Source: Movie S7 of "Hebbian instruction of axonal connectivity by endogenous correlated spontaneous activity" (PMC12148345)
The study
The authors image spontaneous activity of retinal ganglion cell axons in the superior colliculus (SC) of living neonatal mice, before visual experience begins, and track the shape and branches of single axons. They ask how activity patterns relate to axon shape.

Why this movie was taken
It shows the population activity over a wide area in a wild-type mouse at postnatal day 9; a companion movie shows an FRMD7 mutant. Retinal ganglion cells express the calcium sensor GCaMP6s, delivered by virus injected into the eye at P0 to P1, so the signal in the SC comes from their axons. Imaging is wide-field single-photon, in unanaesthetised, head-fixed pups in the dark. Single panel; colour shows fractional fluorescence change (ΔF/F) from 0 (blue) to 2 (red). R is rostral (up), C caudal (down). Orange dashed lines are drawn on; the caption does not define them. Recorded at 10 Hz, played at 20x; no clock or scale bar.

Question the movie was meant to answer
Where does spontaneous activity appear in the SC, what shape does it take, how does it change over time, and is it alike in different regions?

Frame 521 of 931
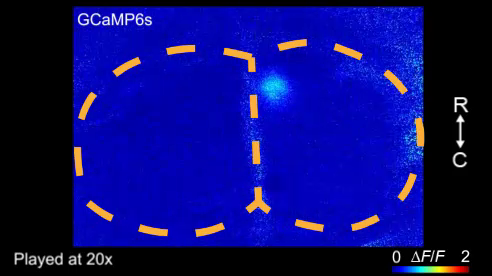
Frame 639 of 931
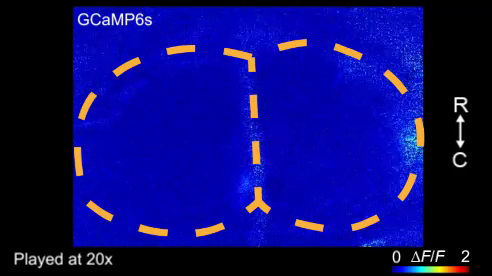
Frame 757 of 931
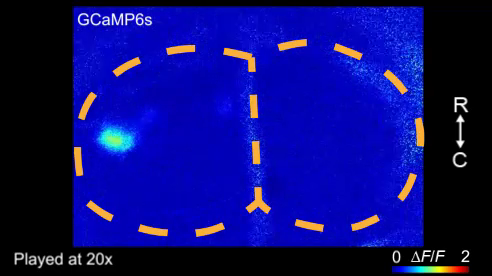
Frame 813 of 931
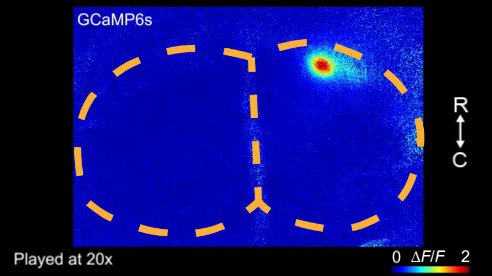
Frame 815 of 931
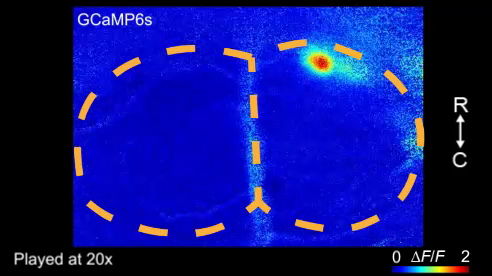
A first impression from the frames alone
Axons fire again soon after a front passes, where the cells should be refractory. The medial arm of the left front runs beside the midline at 612. My notes record a stronger flare in place near 625, at or next to axons crossed near 599. Retinal waves normally leave a refractory territory behind them, so a stronger second event would mean fast recovery, a second set of cells in the same retinal patch (for example ON versus OFF types firing in turn), or a front folding back. OFF cells firing after ON cells is known from other work on glutamatergic waves, which makes that reading especially worth testing. Low baseline near the midline may exaggerate amplitude.

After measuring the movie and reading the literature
Wave hooks back beside the midline
In one event in a newborn mouse, a wave of retinal activity passed beside a small patch near the brain's midline, curled round its far end and, very roughly 10 seconds later, lit that patch brightly, but the movie cannot show that any single nerve fibre fired twice.

The missing test comes first: this movie cannot show whether the same axons fired twice, because many overlapping arbors share each pixel. What follows concerns one event in one animal.

A place on the retina that has just fired is normally quiet for tens of seconds, so the first reader's note of a stronger flare soon after a front passed was worth checking. The flare is there. A front travels caudally through the left colliculus, passes lateral to a small patch beside the midline at 593-603 and rounds its caudal end at 605-613. A weak arm then runs rostrally along the midline (615-619), and from its tip a flare spreads laterally at 621-631. The passes are about 11 s apart, by an estimate from Fig. 3E that could be off by nearly twofold.

Two peaks in one place exist: 786 of 1422 flare pixels, median lag 28 frames. In those pixels the second is barely stronger (median ratio 1.09). The flare is strongest where the first pass was weak: 241 of 300 core pixels had earlier signal below half the flare. That patch was not silent, though: 206 of 300 had exceeded 0.5, and first and second amplitudes are uncorrelated.

I read this as a front folding back into a weakly lit patch (0.60). The border's double peak needs no refiring. A second source confined to weakly lit pixels, blurred by 7-9 pixels, reproduces it; a blur of 5 or less does not fit well, and the movie's sharpest edges do not settle the true blur. The overlap is within one arbor's size, and neighbouring arbors intertwine.

An independent midline flash, like the paper's Fig. 3E, is the main rival (0.25). True fast recovery is possible (0.10). ON-then-OFF firing is unlikely, since its lag is about 1 s.

The FRMD7 movie gives mixed support. One sequence (161/185) also hooks beside the midline and largely avoids the patch just fired. Two others refire at their own peak, against any rule that only borders refire. Hooks were seen in 2 of 5 sequences viewed closely; 18 midline episodes were counted across both movies, mostly unscored.

The source passages searched do not discuss fold-back. The nearest opened paper, PMC2098868, already predicts that later waves invade old borders. What is left is one in vivo example of a known kind, and sparse two-photon imaging would decide the cell question.

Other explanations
1. Independent midline flash that happens to follow. The paper shows a "flashlike" midline event fading by 6 s (Fig. 3E). For: same shape and brightness, same place as the 251 flare. Against: it begins at the tip of the arm that had just run rostrally, without a dark gap. 0.25.

2. Same axons firing twice after about 11 s (fast recovery). For: full-size double peaks at the rim; S8 579/619 refires at its own peak. Against: blur-only fits explain the rim without it; typical repeat intervals are much longer (median 344 frames in S7, 254 in S8). Not excluded. 0.10 as main account.

3. ON cells, then OFF cells. For: known in glutamatergic waves. Against: that lag is 0.8-1 s (PMC4861735), this one about 11 s, and it varies from 16 to 36 frames; in the masked field of S7 other short-lag clusters are few and have lags of 56-74 frames. No cell-type test exists here. 0.03.

4. Scatter or arbor overlap. As the source of the rim's double peak it is sufficient and is part of the best explanation; as the source of the whole flare it fails, because the core is brighter than anything around it. 0.01 alone. The rim/core timing difference does not exclude it, since a spreading source would also give that.

5. Motion or colour-map artefact: localised, smooth over about 10 frames, quiet background. 0.01.

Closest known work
Nearest opened: PMC2098868 (passages read), a model in which later retinal waves invade the borders of an earlier domain more readily than its centre. Same: border re-lighting, fresh centre. Differs: cholinergic model over minutes, no hook within one episode. Left as new: one in vivo example, in collicular axons, of a front curling into a weakly lit patch within seconds, with no proof that cells refired.
PMC4256014 (passages read): waves bounded by territory refractory for tens of seconds; spirals if recovery is fast. Simulation only.
PMC4861735 (passages read): ON then OFF, 0.8-1 s; about tenfold shorter.
PMC10181181 (passages read): collicular map model with an OFF delay of about 1 s.
PMC9938278 (abstract opening only): not opened.
The authors' earlier in vivo wave study (their ref. 10) was not found in the open collection. No open in vivo report of such a hook was found, a limited search.

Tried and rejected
First double-peak scan swamped by noise at the lateral edge; repeated with a tighter mask. First colour inversion dropped about 20% of pixels and clipped; redone. My earlier claim that the flare is the negative of the first pass was narrowed: no correlation (rho -0.03) and 206 of 300 core pixels had already exceeded 0.5. My earlier rejection of scatter for the rim was withdrawn after the blur-only fits. ON-then-OFF rejected on lag. Supplementary figures could not be viewed.

